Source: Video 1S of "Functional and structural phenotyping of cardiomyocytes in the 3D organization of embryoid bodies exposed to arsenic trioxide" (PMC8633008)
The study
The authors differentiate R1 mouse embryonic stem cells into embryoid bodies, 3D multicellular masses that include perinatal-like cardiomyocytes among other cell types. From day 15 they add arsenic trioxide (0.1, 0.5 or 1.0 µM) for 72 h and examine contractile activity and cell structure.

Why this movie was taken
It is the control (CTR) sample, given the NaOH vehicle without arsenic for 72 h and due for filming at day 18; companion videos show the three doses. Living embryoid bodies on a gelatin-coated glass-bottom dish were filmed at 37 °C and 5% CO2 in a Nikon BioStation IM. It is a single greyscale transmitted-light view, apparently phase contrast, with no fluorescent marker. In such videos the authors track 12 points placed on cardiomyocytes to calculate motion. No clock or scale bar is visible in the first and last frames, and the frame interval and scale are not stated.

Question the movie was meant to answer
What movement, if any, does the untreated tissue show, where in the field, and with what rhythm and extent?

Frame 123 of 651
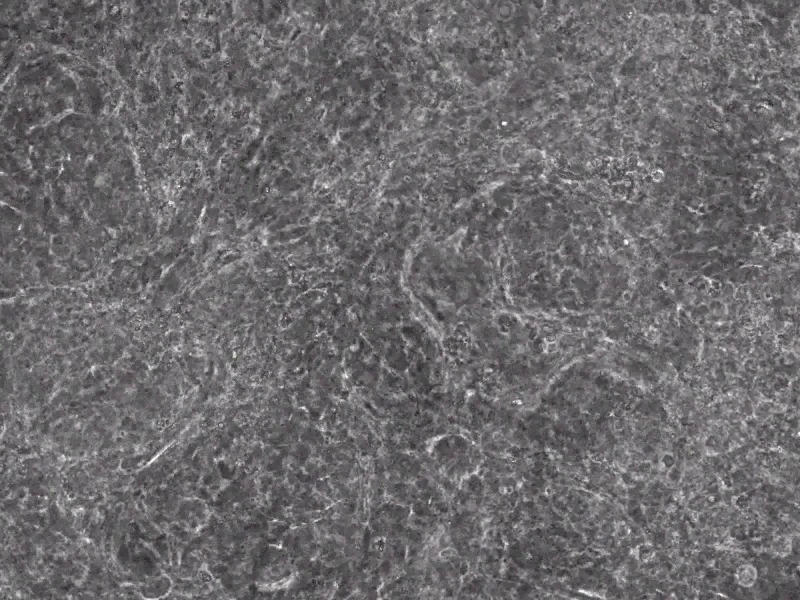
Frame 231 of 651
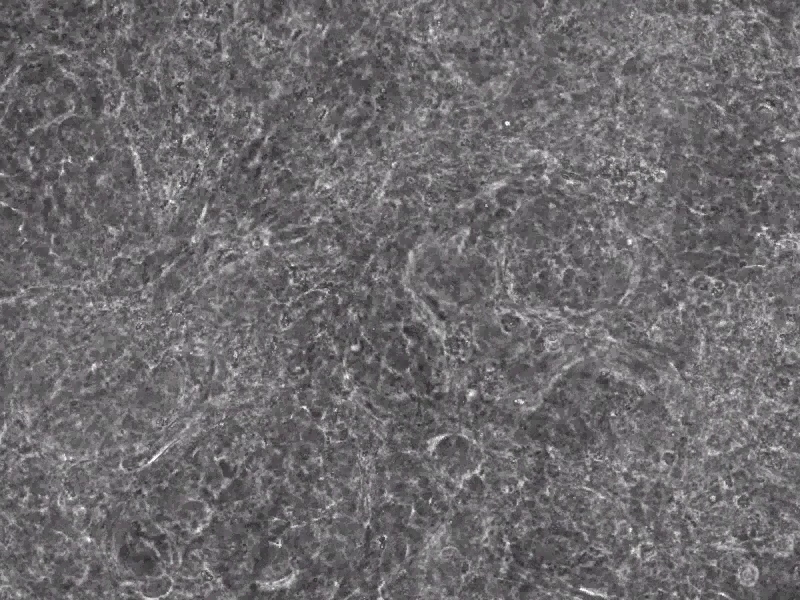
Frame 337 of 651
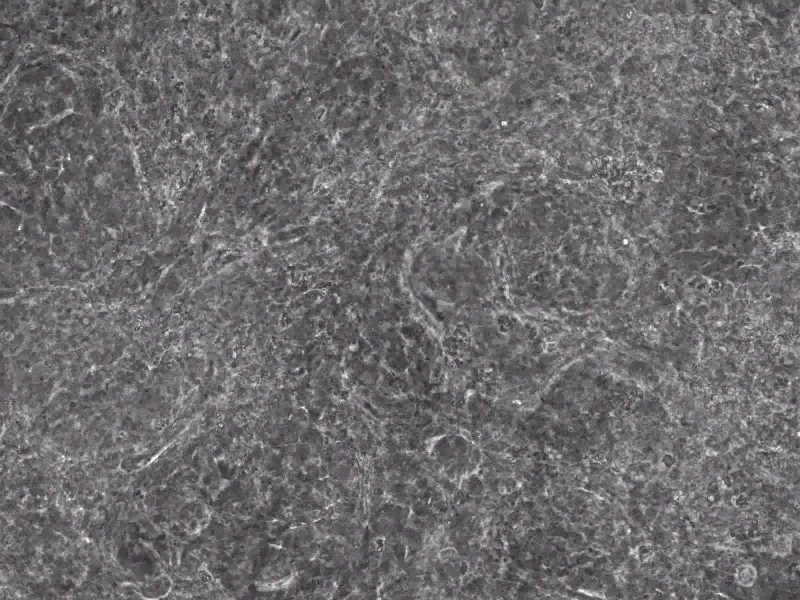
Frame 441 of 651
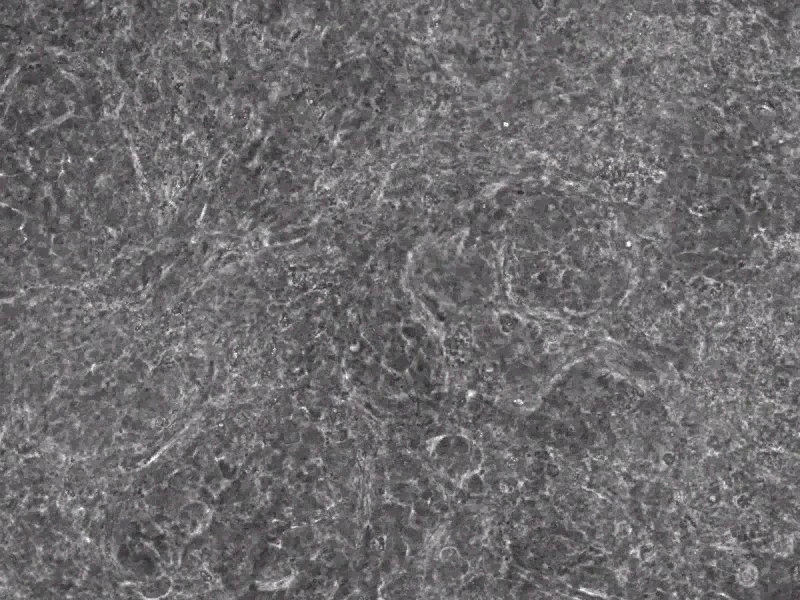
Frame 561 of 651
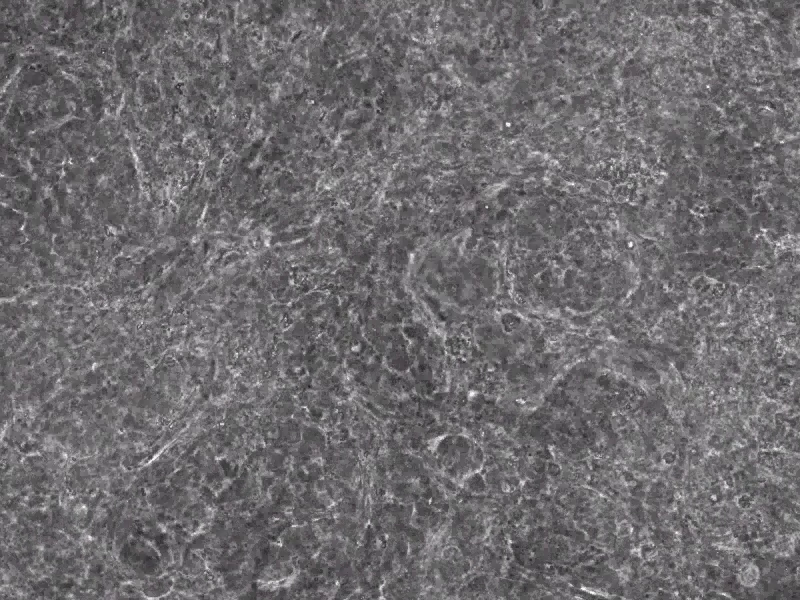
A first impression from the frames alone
The drift between the two rhythms appears to reverse as the main rhythm slows, while the second stays near 14 frames. Frames (through the notes): the second pull trails the main stroke by about 3 frames near frame 71, about 6 near 113 and about 8 near 129. By 213-229 it falls shortly before the next main stroke, so it is losing phase. It is still just before the main stroke at 255, 299 and 387, then falls after one at 413 and 427. If one unsampled pull occurred near frame 400, the second rhythm was gaining phase by then, because main intervals had lengthened to about 16 frames while second-pull spacing was about 13-14. Inference: two pacemaking clusters close in rate, one drifting and one steadier, perhaps with an episode of weak locking just before the main stroke between about 213 and 387. This is more specific than 'no fixed order', and a conducted wave or rebound would not predict a sign change. The pulls used are a sparse sample, so missed cycles could alter the picture.

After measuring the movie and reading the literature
Two heart-tissue rhythms wander in and out of step
In one film of untreated heart-like tissue, an area pulled from beyond the lower-left edge keeps its own beat at almost the same average pace as the main beat, and the gap between the two grows, shrinks and grows again, as two unlinked, slightly irregular clocks would.

What cannot be settled comes first. There is no electrical or calcium recording, the second source is not visible, and this is one control film, so cause and coupling mechanism are untested. Seven of 46 expected second pulls were not detected, although injected full-size pulls are found 97-98% of the time: some were weak or absent.

The film has two beats. The main one shifts nearly the whole field, most strongly around the rounded groups. A second, smaller pull draws lower-left tissue down and left, opposite to the main drag, and fades away from the left and bottom edges. In 19 isolated pulls the corner moves 1.27 px, against at most 0.10 px in quiet-frame draws.

After subtracting passive strain I listed 46 main strokes and 39 second pulls. The first reader's timings hold. The second pull loses phase to about frame 229, regains to 340, slips to 387, regains to 469, loses to 525 and regains to the end. The drift therefore reverses several times, not once. The result is the same at five detection thresholds and survives in the 21 isolated pulls alone, with a smaller rise. The main rhythm slows up to frame 480, but not significantly over the whole file, and the second speeds up slightly, so 'one drifting, one steady' is only partly right.

A reversal sounds like interaction, but unlinked irregular clocks of equal mean rate do the same. Reshuffled trains with the same missing slots range over 1.06 cycles; the film gives 1.08. Synchrony is 0.10 against 0.30. Neither rhythm's interval depends on the other's phase. The proposed lock at 213-387 is no tighter than chance (0.52 against 0.56, 11 pulls), and the longest plateau is matched in 32% of reshuffles. Mutual coupling above about 0.05 cycle per beat would have been seen; weaker or one-way coupling would not. The closely equal mean rates are not explained by this null and leave room for weak coupling.

One pacemaker with a delay, and elastic rebound, are very unlikely because the delay runs through a full cycle in both directions.

Other movies show separately timed regions clearly in 1 of 3, but the reversal was not measured there. The source paper reports only mean beat frequency; its Fig 3S shows separate cardiomyocyte strands. The nearest opened result is spheroid pairs that overtake each other until compression locks them (PMC8313529). What is left as new is small: a measured two-way phase wander within one embryoid body field.

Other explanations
1) Weak or intermittent locking before the main stroke, frames 213-387 (the reader's suggestion): about 0.15. For: equal mean rates; a plateau within 0.15 cycle lasting 96 frames, inside 159-259. Against: in 213-387 (11 pulls) synchrony is 0.52 against 0.56 in the null (p=0.55) and phase ranges over 0.66 cycle; the plateau is matched or exceeded in 32% of uncoupled reshuffles.
2) One pacemaker with a conduction delay: <0.03. The delay passes through the whole cycle in both directions.
3) Passive rebound: <0.03. No fixed lag; 22 pulls are at least 3 frames from a main peak and survive passive subtraction.
4) Capture stutter: <0.05 as the cause of the reversal. A timebase error affects both rhythms; it can add jitter and hide pulls.
5) False reversal from missed or false pulls: <0.05. Same rise and fall at all five thresholds, and still present in the 21 isolated pulls alone. From 413 to 646, 18 consecutive slots were each assigned a pull, though some are weak (0.30 at 553, 0.32 at 575).
6) Drift of the main rate alone: partly true to frame 480, but the second rhythm also changes.

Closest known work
Nearest: PMC8313529 (opened, passages): two human cardiac spheroids beat independently, one repeatedly overtaking the other in phase, then synchronise once coupled mechanically by compression. Same: two unlocked heart-cell clocks. Differs: rates 0.86 and 1.54 Hz, one-way overtaking; here near-equal rates and a two-way wander within one tissue.
PMC8178324 (opened, passages): clusters synchronise after contact; interval fluctuation matters. No reversing phase in the passages read.
PMC517946 (opened, passages): two independently beating rat myocytes synchronise within 90 min of contact.
PMC5684290 (abstract opening only): coupled cells tune to the steadier one; model.
PMC13405318 (abstract opening only): beat synchrony among cardiomyocyte clusters.
Left as new: the measured two-way phase wander of two near-equal rhythms in one embryoid body field (1 movie). Not found in seven searches; separately beating areas themselves are ordinary by established knowledge.

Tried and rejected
Whole-field SVD/NMF: mixes active and passive lower-left motion. Three-template regression: main and top templates collinear (0.85), not used for timing. First residual: bad baseline in frames 1-27, replaced in a check. Rayleigh scan: neither rhythm is a strict clock (0.61 and 0.49). Local-deformation NMF in four movies: failed to find the known lower-left pull, so not used as evidence. The coarse regional test of a check finds the lower-left pull only one way (24% of its events without the right side), so its negatives in other movies are weak. A pull at the top edge just before several main strokes (121, 335, 423) was not pursued.

